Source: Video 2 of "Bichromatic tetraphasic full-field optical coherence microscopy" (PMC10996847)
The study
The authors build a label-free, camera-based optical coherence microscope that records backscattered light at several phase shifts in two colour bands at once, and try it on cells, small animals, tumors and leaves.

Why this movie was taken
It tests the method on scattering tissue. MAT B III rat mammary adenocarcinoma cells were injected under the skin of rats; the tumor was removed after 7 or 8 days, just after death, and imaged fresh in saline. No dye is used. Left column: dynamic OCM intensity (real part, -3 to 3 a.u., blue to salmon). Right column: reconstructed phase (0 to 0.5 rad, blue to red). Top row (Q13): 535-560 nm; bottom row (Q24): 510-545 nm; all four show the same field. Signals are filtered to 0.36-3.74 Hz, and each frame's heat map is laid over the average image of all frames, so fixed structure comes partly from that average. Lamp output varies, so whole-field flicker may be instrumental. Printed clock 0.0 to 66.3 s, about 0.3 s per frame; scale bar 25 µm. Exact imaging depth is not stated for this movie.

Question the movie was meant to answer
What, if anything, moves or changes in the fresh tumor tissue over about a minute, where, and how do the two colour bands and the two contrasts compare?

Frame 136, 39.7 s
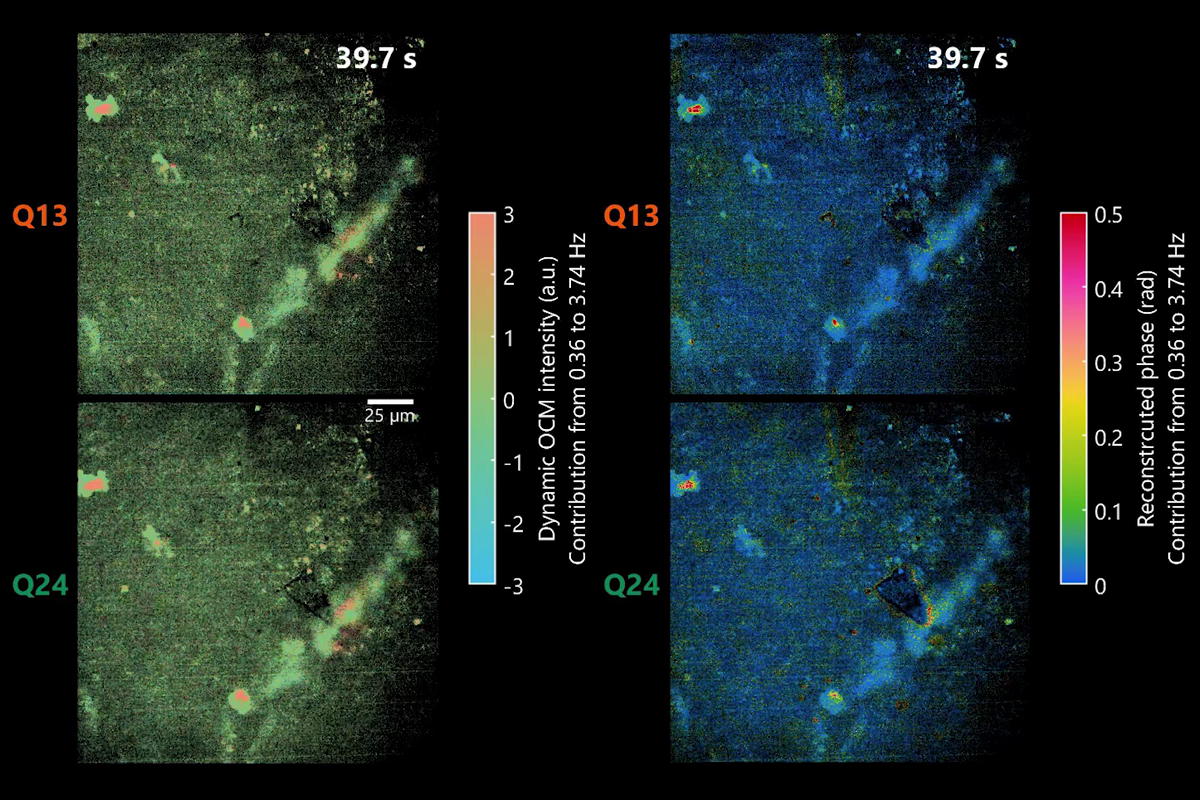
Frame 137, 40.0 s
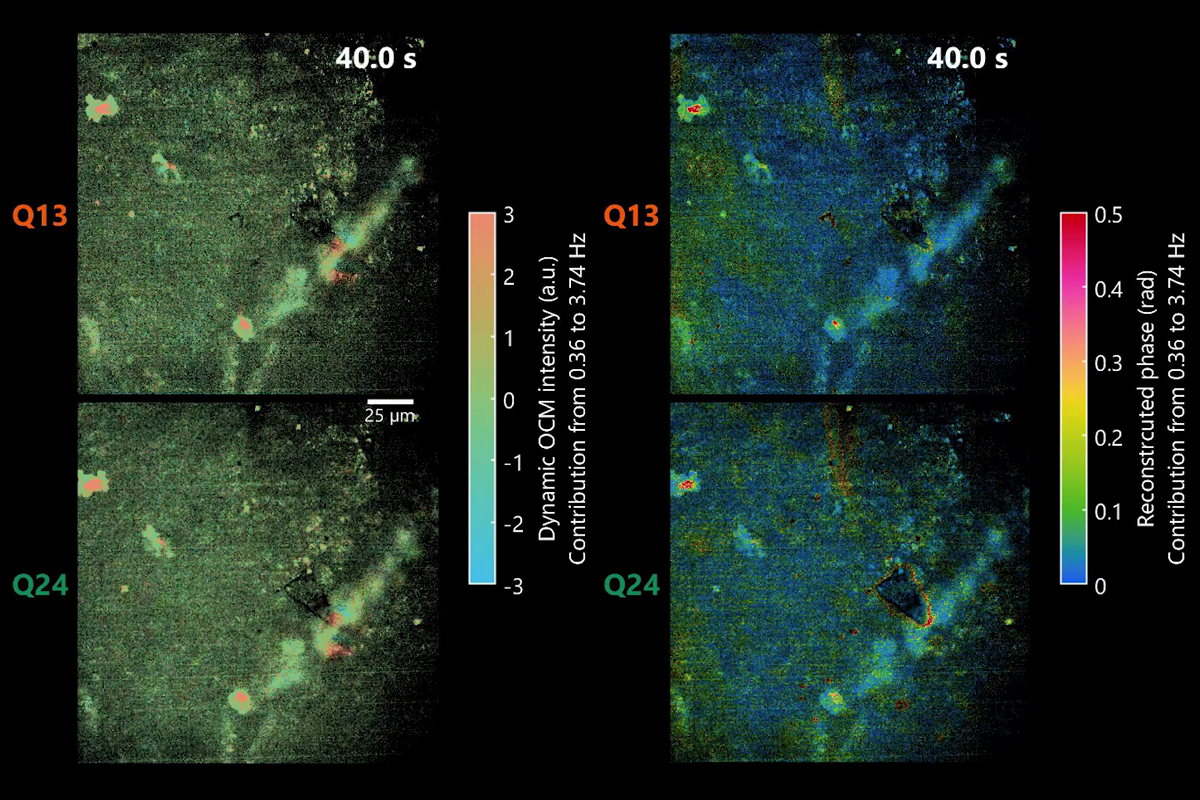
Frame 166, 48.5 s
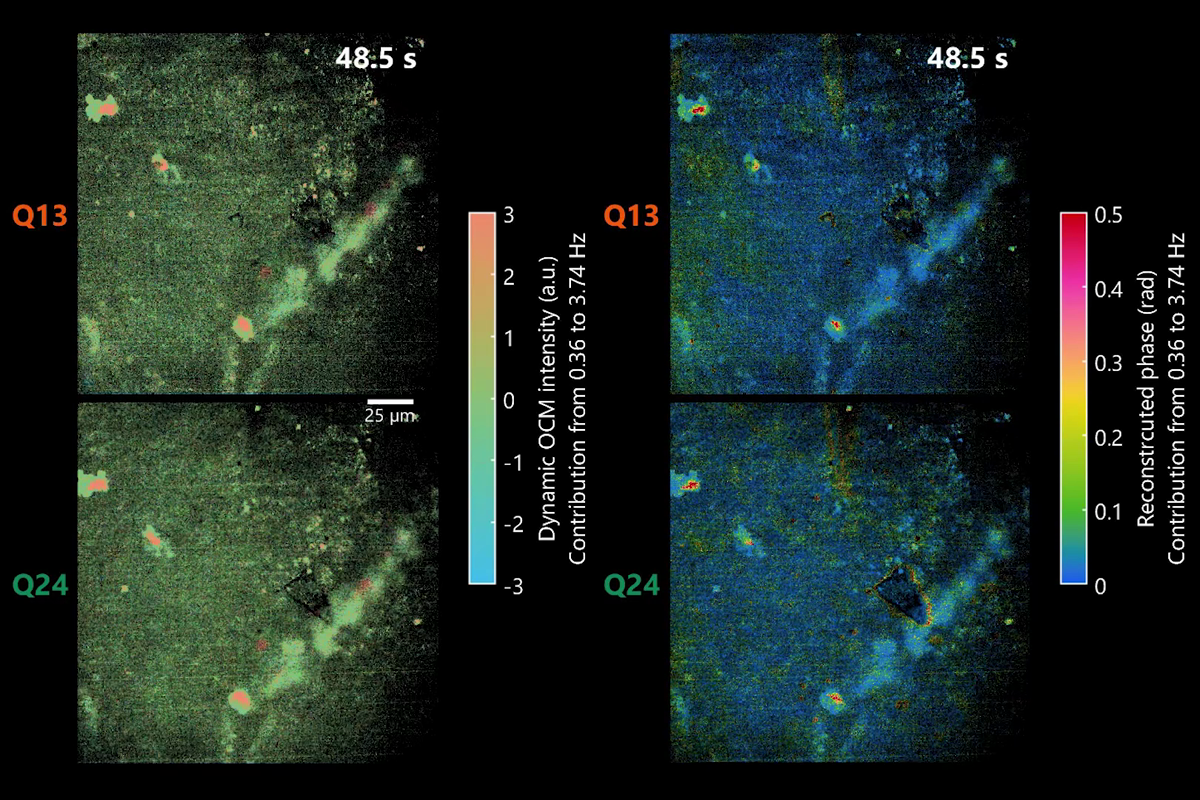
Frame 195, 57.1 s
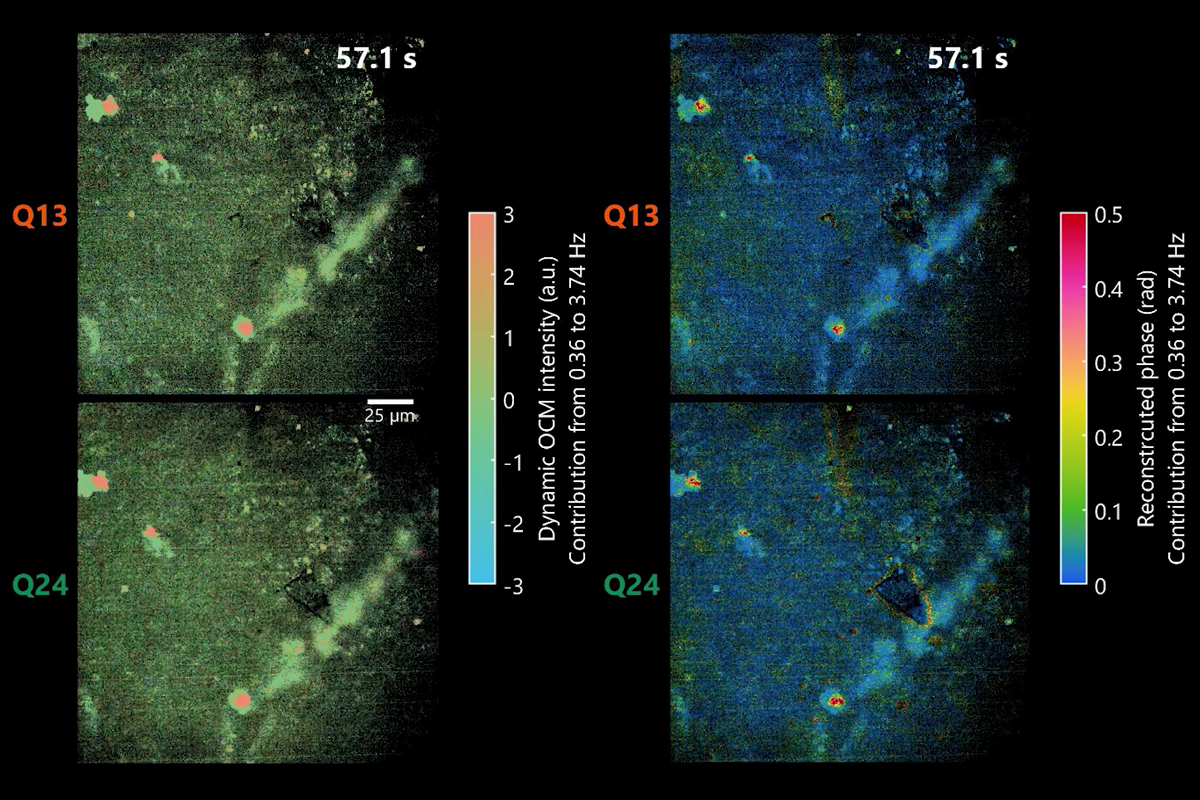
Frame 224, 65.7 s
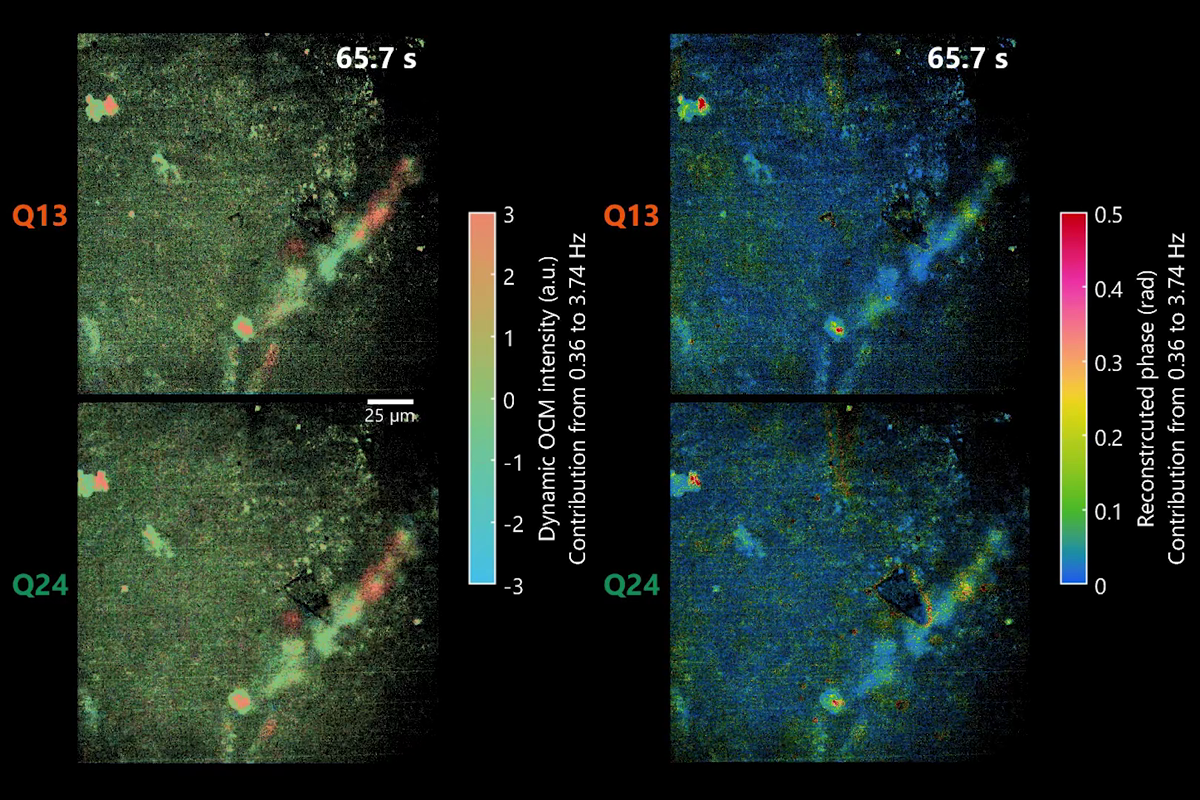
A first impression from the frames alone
A previously quiet body switches on, its active spot creeps to its tip, then it goes quiet. Seen: for most of the first half the body has only low phase. A compact high-phase core is present by about 41.4 s, is strong at 48.5-49.1 s, sits at one tip by 50.9-57.1 s, and is weak at 62.5 s and absent at 64.2 s. It persists when parenchymal phase is low (57.1 s), so shared drift does not account for it. My estimate is about 5 µm in 9 s, roughly 0.6 µm/s, well below the strand's pulses and within the known range of intracellular transport. Inference: organelle or membrane activity in one still-living cell (blebbing or other surface activity is an option), a slowly turning loose cell, or a particle dragged along it. It is the best candidate for single-cell activity in the movie, and it is episodic.

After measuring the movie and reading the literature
A wandering bright speck, probably not a cell switching
The "cell" that seemed to switch on and off is most likely the averaged trail of a small bright object wandering a few micrometres through fresh tumor tissue, a movement that the source paper already plots as a coloured streak.

What cannot be tested comes first: there are no raw frames, fixed tissue, ATP depletion or viability dye, and neither other movie shows tumor. Identity and life of this object therefore stay open, and everything below concerns one body in one movie.

The late part of the first reader's observation is real. Phase excess reaches 0.23 rad at 41.5 s and 0.36 at 57.2 s, when the surrounding tissue is low, and is gone by 63.4 s. A strict control threshold in phase passes only 8 frames in one band and none in the other, so the stronger evidence is amplitude. There the spot moves 5.1-5.4 µm between 49 and 57.5 s, agrees in position between bands at r = 0.99, and moves continuously from 28.6 to 63 s, unlike any of 2000 shuffles.

The body was not quiet before. Amplitude spots appear in or beside it at 4-9 s, at 16-20 s and from 27 s. Whether those before 28 s are the same object is not shown.

The best reading, about 75%, is a small bright object whose averaged trail looks like a cell. Each frame is laid over the average of all frames, so movement leaves apparent structure. At most 27% of the body is hot at once, yet 468 of 476 pixels are hot at some time. Brightness follows occupancy (r = 0.81), but the strand, a real structure, gives 0.77, so this alone proves little. The more independent hint is Fig. 6a: there the average is a ring with a faint tail, and late activity lies roughly 9-10 µm beyond the tip. That figure uses another frequency band, and its end may carry a filter edge effect, so the hint is not proof.

No directed transport is shown. Over 40-63 s the exponent (0.92, 1.14) is at or below the simulated free-Brownian range, and over 48-58 s it is inside that range. Passive, partly hindered motion fits; so would a vesicle confined in a still cell, which I keep at about 15%. The two other bright bodies examined also hold wandering spots, with the body's steps weakly shared in x with the cluster (0.41).

The paper already plots this. It says larger objects "appear as streaks of distinct colors" in Fig. 6(a), and this body is one of them in both bands. It gives no track, speed or identity for it. What remains is a caution about reading averaged underlays as cell outlines.

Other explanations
(1) A live loose cell moving as a whole (inside the moving-object reading, about 15%). For: the authors mention cells moving in extracellular space. Against: 0.6 µm/s is fast for a crawling mammalian cell (established knowledge); no directed motion.
(2) An organelle or membrane activity inside one still cell, the first reader's reading, about 15%. For: most hot pixels stay within one outline; hindered diffusion fits a confined vesicle; the strand shows that a real structure can give the same occupancy correlation. Against: branched outline, different outline and later activity beyond the tip in Fig. 6a. Blebbing as filmed in PMC12384366 developed over 80-180 min, though single blebs can be faster.
(3) A fixed body rocking or rotating, about 5%. Against: one small spot, at most 27% of the body hot; raw frames would be needed to exclude it.
(4) Instrumental flicker or drift, about 3%. For: x-steps correlate 0.41 with the corner cluster. Against: 0.10 in y, 0.13/-0.13 with the blob, continuous path. Field-wide fringes at 0 s are an edge effect.
(5) Several objects: likely before 28 s, compatible with the best explanation.

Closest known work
PMC10996847 (opened): same specimen and object, plotted as a moving-object streak. What is left as new is only a track, a speed and the warning about the averaged underlay. PMC12384366 (opened at passages): FF-OCT of blebbing in drug-treated HeLa cells over hours; same kind of imaging, different sample and timescale. PMC9122094 (opened at passages): FF-OCT review, mentions following cell migration and apoptosis in culture, no wandering scatterer found in the passages. PMC10539404 and PMC7429964 (search listing only): dynamic FF-OCT of live cultures and organoids. Searches for particle or cell tracking in this modality found nothing closer.

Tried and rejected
Phase thresholding from off-body control boxes: only 8 (Q13) and 0 (Q24) frames passed. Amplitude was used for tracking instead; why the threshold was so high was not tested. The phase time map from the movie was dominated by whole-field flicker, while amplitude showed the gradient. Occupancy correlation as proof of a trail: dropped as decisive, because the strand gives 0.77. Directed drift at 48-58 s: exponent is inside the Brownian null. A single object for the whole movie: not supported before 28 s. A clock mismatch between movie and Fig. 6a: dropped, the colour order and approximate times agree by eye. Constancy of overlay brightness returned NaN and is not used. The blob at the strand's end is a weaker comparison: its spot fills a median 43% of its outline.

